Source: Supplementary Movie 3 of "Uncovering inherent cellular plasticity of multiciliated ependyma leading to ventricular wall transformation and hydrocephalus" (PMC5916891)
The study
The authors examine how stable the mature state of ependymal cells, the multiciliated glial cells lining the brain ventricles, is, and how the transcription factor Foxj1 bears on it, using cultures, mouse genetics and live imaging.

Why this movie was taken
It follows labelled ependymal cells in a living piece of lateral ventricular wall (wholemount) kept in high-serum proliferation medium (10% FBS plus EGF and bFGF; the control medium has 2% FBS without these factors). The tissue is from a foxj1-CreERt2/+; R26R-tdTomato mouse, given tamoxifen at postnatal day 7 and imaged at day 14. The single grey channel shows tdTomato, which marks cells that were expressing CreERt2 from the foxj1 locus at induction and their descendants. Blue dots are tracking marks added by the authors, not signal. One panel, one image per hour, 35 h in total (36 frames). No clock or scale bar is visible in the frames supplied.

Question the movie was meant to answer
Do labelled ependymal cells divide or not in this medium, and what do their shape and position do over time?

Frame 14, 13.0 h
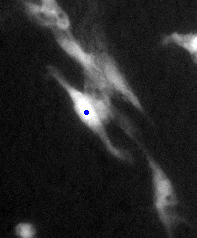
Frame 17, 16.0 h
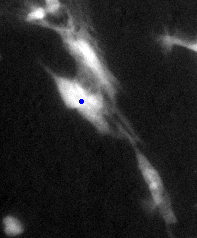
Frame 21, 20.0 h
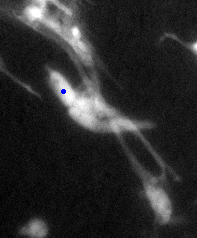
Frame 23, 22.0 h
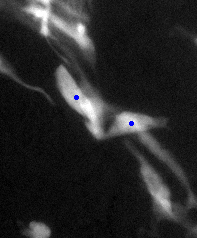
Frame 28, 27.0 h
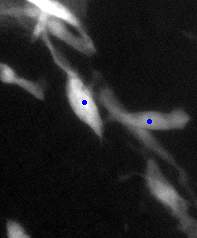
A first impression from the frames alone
The parentage of the marked daughters is ambiguous: three cell-like bodies follow the sphere, and the neighbour is never clearly accounted for. Seen: one bright sphere and one dimmer overlapping neighbour at 19 h give three swellings at 20 h. At 22-23 h the upper marked outline has a plump upper part and a brighter, sharp-edged lower lobe separated by a waist, while the second mark sits on a dimmer body further along the strand. The neighbour is no longer a distinct body. Inference: both true daughters could lie in the upper outline, with the second marked cell being the displaced neighbour. This would also explain why the upper outline holds about twice the tdTomato signal. The authors' marking remains plausible, because the second body appears right after rounding and meets the upper one at a point. Division stays likely either way, but any claim about daughter behaviour depends on this.

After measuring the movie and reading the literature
Second marked daughter may be a neighbouring cell
In the paper's one tissue example of a labelled ependymal cell dividing, an overlapping labelled neighbour leaves it unclear which cells are the two daughters, and the figure and the movie put the second-daughter mark on different bodies one hour apart.

A labelled ependymal cell in cultured ventricular wall rounds up at 19 h and very probably divides. Which later bodies are its daughters is uncertain, because a second labelled cell touches it. This concerns one division, the only one marked in this movie. A nuclear label, z-stack or faster imaging would decide it, and none is available here.

The neighbour is real. In frames 2-10 it is separate and dimmer, and then it overlaps the tracked cell. At 20 h there are three swellings: an upper and a lower lobe divided by a notch, where the sphere had been, and a third to the lower right, linked by a band to a remnant at the neighbour's place. At 23 h the upper outline has a waist, although for several later hours it looks like one spindle.

The paper itself sharpens the point. Fig. 7a prints the 20 h frame as 51 h and marks both daughters within the upper outline, leaving the third swelling unmarked. The movie has no second mark in that frame, and an hour later it sits on the third swelling, about 43 px (27 um) away; no other hourly step of a mark exceeds 26 px. For both to be right, the second daughter must have moved into a body that was already there.

Two readings remain nearly even. In the first, the daughters are the two lobes and the neighbour slid down its own process to become the third body. This needs one cell to move, and agrees with the 51 h panel. In the second, the movie's marking is right and the neighbour took the daughter's place beside or beneath the upper outline. An arm and a thin tail joining the far body to the upper outline, possibly a division bridge, favour this one, as does a fall of 26-35k in the upper outline during the hour of the jump. Signal totals do not choose: the neighbour's side loses 58-120k and the far body gains about 120k in every one of 18 boundary choices, but a half-mother and the neighbour are about equal, so both readings predict this.

Movie 6, with no overlapping neighbour, gives two clear daughters in its one marked division. Movie 2 was too crowded to score: a rounding detector that found both known divisions gave 96 hits there, none of the top five convincing.

Daughter misassignment at low frame rate is a known problem. What is added is narrow: this published figure and movie disagree. Division is supported separately by EdU in the paper, but behaviour of the individual daughters should not be read from this movie.

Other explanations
READING B, the movie's marking is right (about 40-45%): the far body is daughter 2, and the neighbour became the lower lobe or lies under the upper outline. For: the far body appears in the hour after rounding; arm and tail join it to the upper outline, and Movie 6's daughters also stay joined; signal totals fit as well as in A (half-mother 120k + neighbour 105k against half-mother 120k). Against: it needs either the Fig. 7a 51 h mark to be wrong or a 43 px move in one hour, and the neighbour and daughter 2 to pass each other. A 27 um separation is not impossible: a tracking benchmark reports average parent-daughter distances of about 25-27 um for two cell lines at its longest interval.
READING C, one daughter in each outline and the neighbour gone up the dim strand (about 5%): signal after division, about 320-400k, exceeds the mother's lower bound of 219-250k, and no soma appears in that strand. Weak, since the mother is saturated.
READING D, rounding and overlap without division (about 5%): two cells before, three swellings after, and two overlapping bodies in the upper outline at the end; later arrivals could add to the last point.
ARTEFACT: no repeated frames; saturation limits photometry, not the presence of the swellings. Projection of overlapping cells is the cause of the ambiguity.

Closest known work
PMC5916891 (source, opened): same division; its marks contain the discrepancy, which the passages read do not discuss. PMC13251996 (opened), nearest for the problem: low-frame-rate tracking, false links to nearby unrelated cells and large parent-daughter displacements; differs in being cell lines with nuclear label. PMC13106940 (opened): names identity switching and division misassignment as common lineage errors; automated tracking, other cells. PMC12447330 (opened): review citing the source for cell-cycle re-entry; passages read do not examine this movie. PMC5290330 and PMC7467727 (not opened, search openings only): progenitor division and process behaviour, leads only. Left as new: only the specific figure-movie disagreement for this one division.

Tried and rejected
Whole-body photometry, including the first reader's two-to-one argument: rejected as a decider, because a half-mother and the neighbour have similar signal. Sector accounting over 18 boundaries: pattern robust, but both A and B predict it, so I no longer count it for A. Peak counts inside the upper outline: mostly weak. Late two-body appearance (frames 33-36): predicted by A and B. Rounding detector in Movie 2: works on two positive controls, but 96 hits and no clear division among the top five. Frame duplication: none.

